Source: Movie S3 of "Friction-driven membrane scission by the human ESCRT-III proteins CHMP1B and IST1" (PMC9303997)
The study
The authors rebuild a membrane-remodelling reaction from purified human proteins and synthetic membranes, with no cells. They pull thin membrane nanotubes from giant unilamellar vesicles (GUVs) and test what CHMP1B, IST1 and the ATPases spastin and VPS4 do to them.

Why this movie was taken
It tests spastin on a nanotube kept at constant length. A GUV is held by an aspiration pipette, and the tube runs from it to a streptavidin-coated bead in an optical trap. One pipette dispenses 5 µM CHMP1B and 5 µM IST1 NTD (residues 1-189, unlabelled); later another dispenses 5 µM spastin (M87 isoform) with 1 mM ATP. Magenta is membrane lipid, green is LD555-CHMP1B, cyan is LD655-spastin. Text at lower left in the first frame names the proteins. Confocal imaging; the printed clock runs from 00:00 to 08:50 (read as min:s), played at 25x real time. The scale bar is probably 10 µm, as in the matching figure.

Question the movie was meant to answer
Where do CHMP1B and spastin signals appear over time, and what happens to the protein signal and the membrane tube after each addition?

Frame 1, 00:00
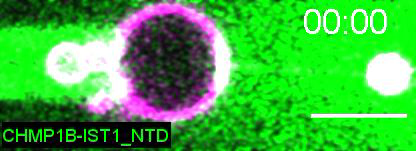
The system is a minimal membrane-remodelling machine: a lipid vesicle, the thin nanotube drawn from it to a trapped bead, and purified ESCRT-III proteins. The vesicle is a lipid reservoir whose tension is set by aspiration. With the tube's length held fixed, lipid can still flow between tube and vesicle as the tube's radius changes. Unlike most ESCRT-III proteins, CHMP1B and IST1 are known to coat the outside of membrane tubes, with CHMP1B against the lipid and IST1 over it, squeezing the tube. IST1 NTD lacks IST1's C-terminal MIT-interacting motifs, so spastin's MIT domain should bind mainly through CHMP1B's tail. Spastin, an AAA ATPase best known for severing microtubules, will test whether such a coat is dismantled, and whether the tube is cut or survives.

CHMP1B is already being delivered: its signal fills the solution on the bead side and inside the aspiration pipette, while the vesicle lumen stays dark, so the membrane is keeping protein out. Lipid and CHMP1B signals overlap along the bead-facing membrane, probably because CHMP1B binds where delivery is strongest, although the saturated display prevents measuring it. Only a faint streak marks the expected tube path, with no clear coat. Soluble CHMP1B may be masking one, so this is an early or pre-assembly state.

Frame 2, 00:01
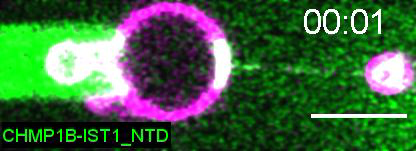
The nanotube already carries CHMP1B, at least in patches: as soluble protein clears from around it, CHMP1B stays along the line from vesicle to bead, strongest in a short segment at the vesicle end and weak and broken further out. This supports the earlier suspicion that free protein was hiding tube-bound CHMP1B. One second of clearing cannot separate unmasking from new assembly. The patchiness would fit separate coat segments that have not yet joined, although faint signal and noise could also break up the line.

The free CHMP1B was probably swept away as delivery paused or its pipette moved. The aspiration pipette stays filled, perhaps because its contents exchange slowly. The bead-facing vesicle membrane keeps a sharply bounded CHMP1B patch, so that protein is membrane-bound. The tube's own lipid signal is barely detectable, so any constriction by the coat cannot yet be judged.

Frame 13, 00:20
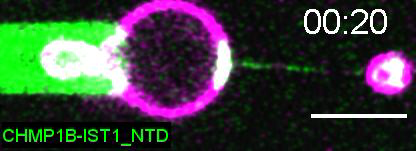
CHMP1B stays on the nanotube after the surrounding free protein has largely cleared, mostly within the first 5-8 seconds, which is what a slowly dissociating polymer would do. ESCRT-III coats elsewhere are likewise stable until an ATPase removes them. Two stretches recur in the same places, one beside the vesicle and one near mid-tube, so the patchiness noted earlier is not just noise. They probably reflect separate nucleation sites. The gap between them looks nearly bridged now, but it varies from moment to moment, so joining is not established. The stretch toward the bead remains almost bare, and with little free CHMP1B left around the tube, further growth may be limited.

The vesicle's bead-facing CHMP1B patch also keeps its boundaries; freely diffusing protein should have spread noticeably in 20 seconds, hinting at a cross-linked layer, although saturation limits this inference. The vesicle lumen stays dark, so its membrane remains sealed. No spastin signal is visible, making this the coat's baseline.

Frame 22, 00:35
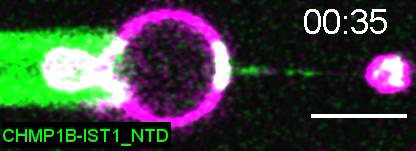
The CHMP1B coat holds without clear growth or loss. The same two stretches persist, one beside the vesicle and one near mid-tube, and the gap between them is again open, so the near-bridging at 00:20 was probably fluctuation rather than joining. With free protein gone from around the tube, the segments seem unable to extend, yet they show no clear shedding over 15 seconds, as expected of a stable polymer with no ATPase present.

The vesicle shifts sideways by about a micrometre with its pipette, and the tube pivots with it but stays straight and attached. Both CHMP1B stretches follow, confirming that they ride on the membrane. Faint lipid occasionally appears along the CHMP1B-poor stretch toward the bead, suggesting continuous, largely uncoated tube there. A coat that squeezes the tube would leave less lipid per unit length, but this signal is too close to noise to compare coated and bare radii. Spastin is still absent.

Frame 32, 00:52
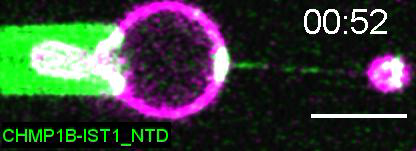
The tube's coat remains in its stable, ATPase-free state. CHMP1B still marks the same two stretches without retreat or bridging, and no spastin signal is visible. Its signal weakens by about a quarter beside the vesicle and less at mid-tube, but the tube's lipid signal there fades too, so the tube is probably slipping from the focal plane rather than shedding subunits. The tube stays attached at both ends, and faint lipid between and beyond the stretches supports continuous membrane there.

The clearer change is in the aspirated membrane. Its tongue lengthens by roughly 1-1.5 µm, mostly by 00:44, then narrows and by 00:52 looks streaked inside. This membrane sits in the CHMP1B-filled pipette without filling its bore, so bound CHMP1B-IST1 may be crumpling or reshaping it. A drift in suction could also stretch it, and the sharper pipette edges suggest that a focus shift contributes.

The bead-facing CHMP1B patch varies in length and appears shorter and more angular by 00:52. A stiff protein layer bent by the tube's pull could produce that shape, but movement through the focal plane could too, so the change is not evidence of disassembly.

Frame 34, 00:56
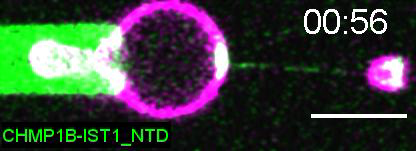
The CHMP1B coat on the nanotube stays in its stable, spastin-free state. CHMP1B keeps the same two stretches, with the gap between them still open, and the small breaks within each come and go from one moment to the next, so they are not shedding. The tube remains held at both ends, and the bead-facing vesicle patch also persists.

Only the aspirated membrane looks different: within two seconds its streaked interior gives way to an almost continuous, speckled CHMP1B and lipid signal, and its tip now looks like a rounded bulb on a narrower neck. So fast a change probably reflects soft, folded membrane moving through the focal plane, or the plane grazing its surface, more than new protein binding. This weakens the idea at 00:52 that the streaks showed progressive crumpling by the coat, though a coat-induced neck remains possible. Saturation there prevents telling the two apart.

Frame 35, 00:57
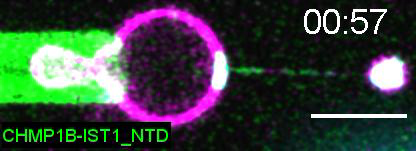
Spastin is starting to reach the system, ending the ATPase-free baseline. Its signal appears as a diffuse haze in the solution below the bead and, within the same second, tints the bead, the edge of the bead-facing CHMP1B patch, the membrane at the pipette mouth and, faintly, the tube: both CHMP1B stretches and a spot just beyond the mid-tube stretch on its bead side. The vesicle lumen and most of the CHMP1B-poor vesicle membrane show no such tint. Spastin is therefore probably being captured mainly by the coat, plausibly through its MIT domain on CHMP1B's tail, an interaction of low-micromolar affinity (PMC9477494). The bead itself also carries CHMP1B signal, so its tint does not separate specific from nonspecific binding.

CHMP1B remains in the vesicle-side and mid-tube stretches, and the tube still links vesicle and bead, so binding has not yet produced visible disassembly or cutting. ATP should be arriving too, but one second is too short to judge its effect.

The vesicle shifts by about 0.7 µm with its pipette, and the aspirated bulb looks hollow again, supporting a focal-plane explanation for its earlier filling.

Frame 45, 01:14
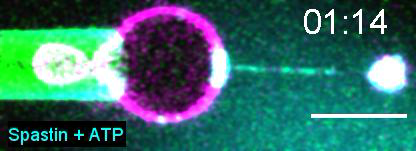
Spastin now reaches the coat in bulk, and the coat takes it up without visibly falling apart. The faint haze at 00:57 was only the leading edge of delivery: soluble spastin surges in from the bead side between 01:04 and 01:09, then spreads around the tube and into the pipette mouth. The vesicle lumen stays dark, so its membrane remains sealed.

On the nanotube, spastin rises well above the local haze on both CHMP1B stretches and only weakly in the gap, which strengthens the case for capture by the coat. One site breaks the match: a spastin-rich spot sits about a micrometre beyond the mid-tube stretch on its bead side, where little CHMP1B was detectable before. A short, sparsely labelled piece of coat may lie there, or spastin may bind something else.

Separated from spastin's overlapping display, the CHMP1B signal drops by roughly 40% as spastin arrives. Energy transfer to spastin's dye, saturation or a focus change could each do this, as could partial extraction, so it is not yet evidence of uncoating. Neither stretch retreats and the tube stays joined, so binding precedes any wholesale disassembly or cutting.

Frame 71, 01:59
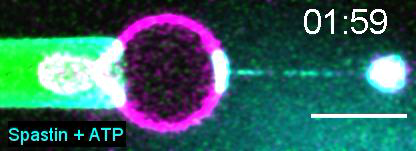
The coat holds spastin without visibly coming apart, about 50 seconds after spastin arrived in bulk. CHMP1B and spastin signals still coincide in the vesicle-side and mid-tube stretches, the gap between them stays open, and the tube still joins vesicle and bead. The separated CHMP1B signal is lowest around 01:30-01:40, at about half its pre-spastin level, and only partly recovers by 01:59. The aspirated bulb fades to a speckled disc and regains its outline over the same period, so focus contributes to the dip; subunits that had been extracted could hardly return, because little free CHMP1B remains.

Spastin haze around the tube thins by about a third, yet spastin on the coated stretches dips with focus and is then at least as strong as before, which supports retention on the coat over mere overlap with soluble protein. The spastin-rich spot beyond the mid-tube stretch also persists, still with little CHMP1B.

If ATP is present at working levels, any extraction must be slow, perhaps because the IST1 layer and neighbouring subunits lock CHMP1B in place, or because local spastin is well below 5 µM. Nothing yet indicates cutting.

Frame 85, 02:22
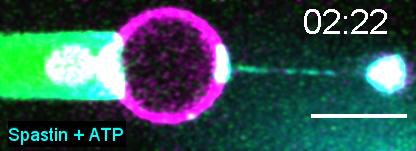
The spastin-loaded coat still resists disassembly more than a minute after spastin's bulk arrival. CHMP1B and spastin signals keep marking the same two stretches, with the gap still open, and neither shortens from its ends beyond the flicker. Soluble spastin around the tube thins noticeably while these stretches stay visible, strengthening the evidence for retention on the coat. Less spastin may now be available to bind, however, so slow extraction could reflect limited supply as much as a tightly locked polymer.

The vesicle drifts about half a micrometre with its pipette. The tube tilts with it but stays straight and joined to the bead, so it remains under tension and has not been cut.

The aspirated tongue shortens by roughly 0.8 µm, with some back-and-forth. If real, that is about 10 µm² of membrane, far more than a thin tube would plausibly take up by relaxing from constriction. Suction or focus drift is likelier than lipid refilling an uncoated tube.

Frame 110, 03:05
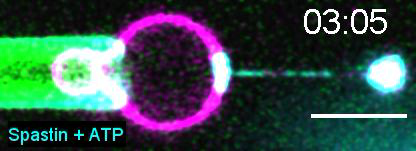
The coat gains spastin even as the supply fades, about two minutes after bulk arrival. Spastin above the local background rises by roughly a fifth on the vesicle-side and mid-tube stretches while soluble spastin around the tube drops almost to baseline, so this signal is bound protein and not haze. CHMP1B changes little on either stretch, so more spastin appears to sit on the same coat. Retention is therefore convincing, and extraction, if it is happening, remains too slow to see. The coat's extent changes by no more than about 0.3 µm. Faint lipid in the gap and toward the bead supports continuous membrane, and the straight, attached tube has not been cut.

Inside the aspiration pipette, from about 02:43, the axis turns dark and mottled, and the membrane bulb again shows a bright rim around a dimmer interior. The focal plane has probably moved nearer the pipette's middle. This qualifies the early "filled" reading: much of that CHMP1B may be stuck to the glass wall rather than free in solution, although dilution could contribute. The bulb's tip now shows lipid with relatively less protein signal, perhaps a sparsely coated region newly in focus; loss to spastin cannot be inferred.

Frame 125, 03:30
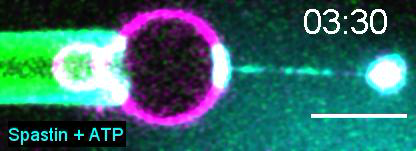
A second wave of spastin bathes the coat, which takes up more of it without visibly disassembling. Soluble spastin, which had been thinning since 01:59, surges back between 03:10 and 03:13, reaching the tube and vesicle within about three seconds and then staying level, probably because its delivery pipette or flow changed. The dark vesicle lumen shows that the membrane still keeps protein out.

CHMP1B and spastin keep marking the same two stretches, with the gap open. Spastin above the surrounding haze rises by a further fifth or so on both, and the CHMP1B signal does not rise with it, so a simple gain in focus is unlikely and extra binding is the better reading. Binding sites had therefore remained open. Renewed supply without visible coat loss weakens the idea that scarce spastin alone was limiting extraction, although some 17 seconds is a short test and ATP cannot be seen. Slow extraction from a tightly locked polymer, or spastin binding that is largely unproductive here, remains possible.

The tube tilts as the vesicle shifts about half a micrometre with its pipette, but it stays straight and attached, so it has not been cut.

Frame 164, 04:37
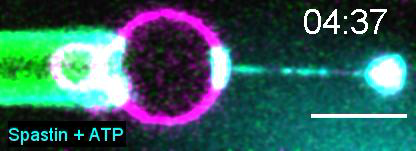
Spastin keeps loading onto the coat, and the mid-tube stretch begins to creep, about three and a half minutes after bulk arrival. Spastin above the haze rises by a further 20-30% on both stretches while soluble spastin around the tube gradually falls by about a third, so the gain is bound protein. The CHMP1B signal does not fall; it rises slightly, so a small improvement in focus may contribute. Neither stretch is lost and the gap stays open, which makes scarce spastin a weaker explanation for the lack of disassembly; a tightly locked polymer, unproductive binding or too little active ATP remain possible.

The spastin-rich spot at the bead-facing end of the mid-tube stretch shifts about 0.4 µm toward the vesicle, and the stretch's near end shifts less, although vesicle and bead keep their spacing. The coat may be compacting or sliding on fluid membrane, or the membrane may be flowing toward the vesicle beneath it.

Faint lipid appears intermittently in the gap and toward the bead, and the straight tube stays attached at both ends, so the membrane has not been cut. The aspirated bulb's lipid-rich tip varies in size without steadily expanding, so it does not indicate progressive coat removal there.

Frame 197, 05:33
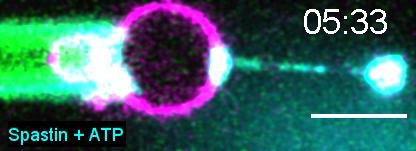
The coat on the nanotube remains loaded with spastin, now about four and a half minutes after bulk arrival, but its pattern keeps creeping toward the vesicle. CHMP1B and spastin still coincide in both stretches and the gap stays open. The bead-facing end of the mid-tube stretch now lies about 0.9 µm closer to the vesicle than when spastin first arrived in bulk; the gap's edges have moved only about 0.3 µm. The mid-tube stretch has therefore shortened and the bare bead-side tube has lengthened, although vesicle and bead have not changed their spacing. The CHMP1B signal does not fall, so compaction or sliding fits better than loss of subunits from that end. A locked polymer, unproductive binding or too little active ATP could still explain the lack of disassembly.

Spastin also builds up as a thick rim on the bead and tapers onto the adjoining tube. The bead carries CHMP1B signal too, so this need not be nonspecific.

Late in the interval the vesicle and its pipette shift sideways by roughly 0.7 µm; the tube tilts but stays straight, attached and uncut. The aspirated bulb's lipid-rich tip condenses from about 05:23 into a compact spot with relatively little protein signal, perhaps a small lipid bud or poorly coated gap, but the shift makes a changed optical section as likely.

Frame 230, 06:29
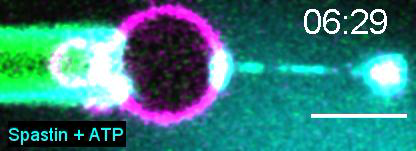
A third wave of soluble spastin arrives, but most of the apparent brightening of the coat is that haze. Spastin around the tube is low until about 06:05, then jumps by 06:09 and spreads around the vesicle, whose dark lumen shows that its membrane still excludes protein. Both stretches shift from CHMP1B-weighted to spastin-weighted signal, while the gap stays comparatively bare. Once the surrounding haze is discounted, coat spastin rises by only about a tenth, so the wave adds little at once to what had accumulated, although saturation hides part of any gain. Saturation also explains why CHMP1B seems to fade in step with the haze; modest extraction could be hidden here, so this shows that the stretches survive, not that every subunit stays.

The bead-facing end of the mid-tube stretch creeps another 0.2-0.3 µm toward the vesicle, and the stretch itself remains continuous.

The vesicle and pipette move sideways by nearly a micrometre, and the straight, uncut tube swings with them. The aspirated bulb's compact lipid spot disperses into a faint rim by about 06:02, making a stable bud less likely than a changed optical section.

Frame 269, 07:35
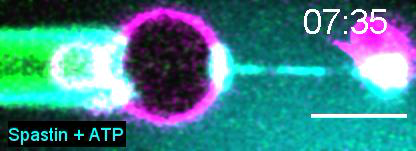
The spastin-loaded coat survives another minute of high soluble spastin. CHMP1B and spastin still mark the same vesicle-side and mid-tube stretches with the gap open, and the creep of the mid-tube stretch toward the vesicle has stopped: its bead-facing end now stays in place. The tube stays straight and aligned with the bead, so it is probably still under tension and uncut, although its faint bead-side end is hard to follow.

The new event is at the bead: between 07:15 and 07:18 a lipid mass several micrometres across arrives against it, and by 07:35 it has changed shape and drawn out a point. This is too much lipid to have come from the nanotube, and the vesicle and its aspirated tongue do not visibly shrink. A stray vesicle or lipid aggregate probably drifted in and was caught by the trap or by the bead's streptavidin.

Much of the mass shows lipid with little spastin signal despite the surrounding soluble protein, in contrast to the thick spastin rim already on the bead. M87 spastin lacks the longer isoform's membrane-inserting hairpin and does not decorate lipid droplets in cells (PMC4395272), so this supports capture by the coat rather than by lipid, though display saturation limits the comparison.

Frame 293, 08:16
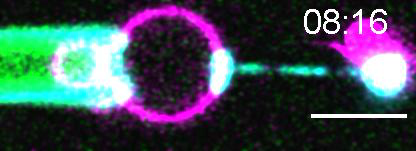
The soluble spastin is now gone, and the coat comes through with both proteins still on it. Free spastin stays high until 08:11, then vanishes from around the tube within about five seconds, probably because its delivery stopped or its pipette was withdrawn. Spastin remains on the vesicle-side and mid-tube stretches without overlying haze, the clearest evidence yet that it is bound to the coat. The stretches look dimmer mainly because the haze has gone: the signal above background is close to what it was before the third wave, so little of the load was merely overlapping protein.

CHMP1B is distinguishable again in both stretches, with the gap open, at a level within about a quarter of that before spastin. Its weakening while spastin was present was therefore mostly optical, and large-scale extraction is excluded, though a modest loss remains possible. Spastin is strongest at the mid-tube stretch's bead-facing end, where CHMP1B is sparse, so the two proteins do not match one to one along the coat.

The tube stays straight, with faint signal continuing to the bead, so seven minutes of spastin exposure has not visibly cut it. The stray lipid mass remains largely spastin-free, again favouring capture by the coat over lipid.

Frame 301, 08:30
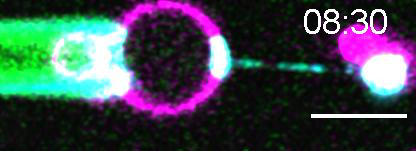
Some spastin leaves the coat once its supply has gone, and most stays. With almost no free protein around the tube, spastin on the coat falls by roughly a fifth beside the vesicle and at the mid-tube stretch's bead-facing end, and less clearly between, while CHMP1B stays level. Part of the load is therefore loosely held and exchangeable, as expected for low-micromolar MIT binding, and the larger part unbinds slowly, perhaps through multivalent contacts or rebinding along the coat. Steady CHMP1B makes focus drift or coat loss an unlikely cause. ATP came with the spastin and has presumably washed away too, so this interval is a weak test of extraction. The gap stays open and no end clearly retreats.

The vesicle and pipette drift sideways by about 0.7 µm, mostly after 08:24. The tube tilts but stays straight, with faint signal still reaching the bead, so it remains uncut.

The stray lipid mass loses its drawn-out point between 08:18 and 08:21 and rounds up. Flow from the dispensing pipette may have been pulling on soft membrane that relaxed once it stopped, though rotation or a focus change could look similar. It still shows little spastin.

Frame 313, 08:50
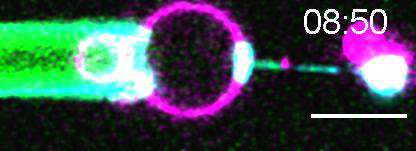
The experiment's constant-length condition ends here: from 08:45 the pipette carries the vesicle about 2.6 µm toward the bead, and the tube shortens while staying straight. The coat survives this. CHMP1B and spastin still mark both stretches, which keep nearly their lengths with the gap unchanged, and about two thirds of the lost length comes from the largely bare bead-side segment. A fluid bare tube can give up lipid as it shortens, whereas a polymer-coated stretch should resist compression, so this fits a stiff coat still gripping the membrane. A coated tube in a companion recording without spastin bows when it is shortened much further, as a stiff coat would.

A compact lipid spot appears in the final frame, slightly off the tube's axis where the vesicle-side stretch meets the gap. It holds far more lipid signal than the whole shortened length of tube could supply, and similar free lipid particles drift through this movie, one below the tube at 08:36. A stray particle passing or sticking is therefore much likelier than membrane swelling between coats.

The movie thus ends with most spastin still on the coat, no clear disassembly, and no visible cut. It does not show whether spastin was actively hydrolysing ATP.

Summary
A vesicle held by suction supplies lipid to a nanotube of nearly fixed length, and CHMP1B, presumably with unlabelled IST1 NTD, coats that tube. At 00:00 free CHMP1B hides the tube. As it clears from 00:01 to about 00:08, two coated stretches emerge, one beside the vesicle and one near mid-tube, with a gap between them and a largely bare stretch toward the bead. They neither grow nor visibly retreat through 00:56, as expected of a stable polymer.

Spastin arrives from 00:57, in bulk by 01:09, and gathers on the same stretches, probably through CHMP1B's tail. It keeps accumulating there for minutes, even while soluble spastin thins (02:22-03:05). Further waves arrive around 03:13 and 06:09. Between about 02:00 and 06:30 the bead-facing end of the mid-tube stretch creeps about 1.1 µm toward the vesicle, then stops. When free spastin clears by 08:16, both proteins remain; spastin then falls by about a quarter while CHMP1B holds. A stray lipid mass has joined the bead by 07:18 and carries little spastin. From 08:45 the vesicle moves toward the bead, and the bare segment supplies most of the shortening.

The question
CHMP1B appears on the tube in two stretches, on the vesicle's bead-facing patch and on aspirated membrane (00:56). Spastin joins these CHMP1B-rich sites from 00:57, about doubles on the tube by 04:37, and mostly remains after washout (08:16-08:50). The match is imperfect: the strongest spastin spot, at the mid-tube stretch's bead-facing end, has little CHMP1B. The gap stays open, and the tube is neither cut nor visibly collapsed during about seven minutes of spastin exposure. CHMP1B signal dips when spastin arrives but returns to within about a quarter of its earlier level after washout, so most of the dip was optical. The movie answers clearly where the proteins go, that the tube survives and that the coat is not removed wholesale. A modest loss cannot be excluded, ATP hydrolysis is not shown, and weak lipid signal prevents measuring tube radius.

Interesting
1. The mid-tube stretch shortens and its bead-facing end creeps about 1.1 µm toward the vesicle while vesicle and bead keep their spacing. The coat may compact or slide, membrane may flow beneath it, or subunits may be lost from one end. High confidence in the movement, low in the cause or in any role for spastin. Repeat without spastin and without ATP, with bleached marks on coat and lipid and a force readout.

2. Spastin loads slowly, then only partly leaves. It may reach sites inside the coat gradually and bind through several contacts, or bind without extracting CHMP1B. High confidence that it persists, moderate that loading is progressive because focus also changes. Compare ATP, no ATP, a hydrolysis-dead mutant and a CHMP1B lacking its tail motif, with photobleaching and an ATPase activity control.

3. A sharply bounded CHMP1B patch persists on the nearly flat vesicle membrane near the tube's base and takes up spastin. It could be a cross-linked layer anchoring the tube's neck. Moderate confidence that it is stable, low for the role. Photobleach it, compare vesicles without tubes, and vary the delivery direction.

